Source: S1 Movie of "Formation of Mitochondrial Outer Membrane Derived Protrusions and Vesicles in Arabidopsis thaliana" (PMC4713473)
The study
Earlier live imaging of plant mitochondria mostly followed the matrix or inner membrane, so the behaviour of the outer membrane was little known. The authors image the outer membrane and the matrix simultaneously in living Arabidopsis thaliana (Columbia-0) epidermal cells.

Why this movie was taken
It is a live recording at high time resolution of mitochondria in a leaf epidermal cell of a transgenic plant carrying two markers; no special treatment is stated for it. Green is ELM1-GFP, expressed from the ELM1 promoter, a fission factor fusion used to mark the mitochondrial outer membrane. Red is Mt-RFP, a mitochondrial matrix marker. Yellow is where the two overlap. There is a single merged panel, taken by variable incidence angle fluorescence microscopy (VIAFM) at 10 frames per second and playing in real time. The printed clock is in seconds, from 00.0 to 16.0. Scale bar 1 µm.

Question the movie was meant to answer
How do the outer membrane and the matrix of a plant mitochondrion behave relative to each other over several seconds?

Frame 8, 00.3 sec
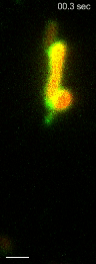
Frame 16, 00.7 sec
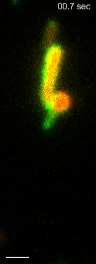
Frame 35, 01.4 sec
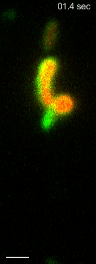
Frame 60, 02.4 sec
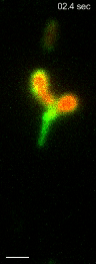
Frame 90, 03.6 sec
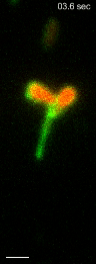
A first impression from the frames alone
Outer membrane is drawn out into a matrix-free tubule, in bouts much slower than nearby transport. Frames: an ELM1-GFP process with almost no Mt-RFP goes from about 0.6 µm at 0.3 s to about 3 µm at 5.1 s. Its fastest bouts reach roughly 1 µm/s, with near stalls between, while the matrix bodies stay behind or move independently. Whole mitochondria in the same cell move at about 4-8 µm/s. This answers the movie's question directly: the outer membrane can leave the matrix. Inference: the tip is pulled against membrane resistance by a loaded motor or a moving ER/actin contact. Pushing from inside is less likely, because the outer part contains no visible matrix.

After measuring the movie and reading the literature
Mitochondrial outer membrane tubule extends slowly, unevenly, then snaps
In the one plant mitochondrion filmed, the outer membrane grew into a thin tube at about half a micrometre per second while the interior followed only part of the way; the source paper already reports the tube and its later snapping, but not the speeds, and what pulls it is untested.

The cause of this tubule's growth is untested: the cell carries no actin, ER or motor label, and there is one tubule, one extension and one rupture.

What is seen: a mitochondrion in an Arabidopsis leaf cell puts out a thin process carrying the outer-membrane marker. It grows from about 0.6 µm at 0.3 s to about 3 µm at 5.1 s while the matrix-rich bodies stay near their place. Three parts of the first reader's description need narrowing. The tubule is matrix-free only in about its outer half; Mt-RFP enters the base, its front advancing at about 0.25 µm/s while the tip runs ahead, so the gap grows from 0.8 to 1.7 µm. Extension is uneven beyond jitter, 0.3-1.1 µm/s with mean 0.53, but after one early pause it does not stall until 5.6 s. Free mitochondria here peak at 3.9-5.6 µm/s, not 4-8, with medians of 1.2-3.0. Speeds use true steps of about 0.11 s, since the file repeats images.

Is the tip pulled? A push by matrix is unlikely because the matrix trails. The best clue is the rupture near 15.4 s, ten seconds after the reported window: the stub shortens toward the body at about 2 µm/s and the tip fragment runs on at about 8, then 5 and 4 µm/s. Slow while tethered and fast when freed fits a loaded puller, by inference. I tested whether a passing mitochondrion could be the tow. In 2 of 2 earlier passes the tip stayed put, and after rupture the fragment outran the mitochondrion. Against this, the rupture coincides with that mitochondrion's third departure, with a tip shift of 2-4 px at the edge of jitter. Moving ER, an unlabelled organelle or local flow remain open, and pre-loaded membrane may have fed the fastest bout, since the stub brightened just before it.

The source paper shows this same recording in Fig 1C, names the structure, marks the matrixule in its base and describes the pinching off; Fig 2C shows one MIRO1-labelled tubule. Figs 3-5 and S1 Fig add vesicle and tubule counts, no extension kinetics. In COS-7 cells pulling force is already shown to separate outer from inner membrane and yield matrix-free vesicles (PMC10998583); in plants, ER stretching with snap-back is described (PMC4585081).

The core finding is therefore already published. What remains is a set of speeds from one tubule. Tip tracking with labelled actin and ER, and in myosin XI mutants, would decide the mechanism.

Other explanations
1. Tip stuck to moving ER, an unlabelled organelle or local cytoplasmic flow, with no motor on the outer membrane (about 35%, inside "external pull"). For: coincident third departure of a neighbouring mitochondrion; unlabelled ER cannot be excluded. Against: tip unmoved in 2 of 2 earlier passes; fragment outruns the mitochondrion; no labelled organelle sits at the tip during 1.5-5.6 s.
2. Push from inside by matrix or inner membrane (about 12%). Against: front lags, gap widens. Not excluded: inner membrane with little matrix, unlabelled here; the source found MitoTracker undetectable in vesicles, not in this tubule.
3. Unfolding of pre-loaded membrane or movement into focus (about 12%). For: the stub brightens between f27 and f30, before the fastest bout. Against: steady growth in one line with similar brightness along it.
4. Body retreats from an anchored tip (under 5%). Against: the tip moves about 54 px while the red bodies stay at rows 106-115 to 5.1 s.
5. Artefact (under 3%): duplicate frames, bleed-through and jitter measured. An ELM1-only artefact is made less likely by the MIRO1 tubule in Fig 2C (one still).

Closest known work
Nearest: PMC4713473 (source, opened): the same tubule in the same movie, including base matrix and break; no kinetics or mechanism.

PMC10998583 (opened): COS-7; tensile force pulls tubules, can decouple outer from inner membrane (18.95% of 159 spontaneous tubulations leave a matrix-void segment), and tubule fission makes matrix-free vesicles. Same sequence and the proposed cause, tested there. Differs: animal cell, recruited kinesin, DRP1-dependent.

PMC7478960 (passages): KIF5B-driven mitochondrial tubulation, tip velocities; about nucleoids.

PMC4585081 (passages): plant mitochondria stretched by ER into matrixules, snap-back after fission; motility 1.5±0.4 µm/s; no outer-membrane marker in passages read.

PMC2694364 (passages): Arabidopsis root-hair mitochondria, means 0.64-4.03 µm/s. Tubule speeds of about 0.5 µm/s lie inside the slow zone's range, so "slow" is relative to this field only.

PMC4973790 (outer-membrane bridges, by title) was unavailable and unchecked.

Left as new: the speed and matrix-lag numbers for one plant tubule, and the post-rupture fragment speed.

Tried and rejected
- Repeated full stalls: not supported after 1.5 s.
- Wholly matrix-free tubule: rejected; base fills with Mt-RFP.
- Free transport of 4-8 µm/s: measured peaks 3.9-5.6. Only the ruptured fragment reached about 8, in one step.
- Tow by the passing mitochondrion: tip did not follow in 2 of 2 clean passes; third departure coincides with rupture and stays ambiguous. Correlation of tip with that mitochondrion during 11.6-15 s (r = 0.25; differences -0.12) is unusable because its green rim contaminates the tip reading (rows 201-211).
- Fragment travelling side by side with the mitochondrion, as I first wrote: corrected; it catches up.
- Membrane conservation from green totals: green and red both fall; confounded.
- Tubule narrowing: FWHM constant, optics-limited.
- First tip script failed, redone. Matrix front cannot be read before about 1.8 s (halo) or after about 8 s (overlap).

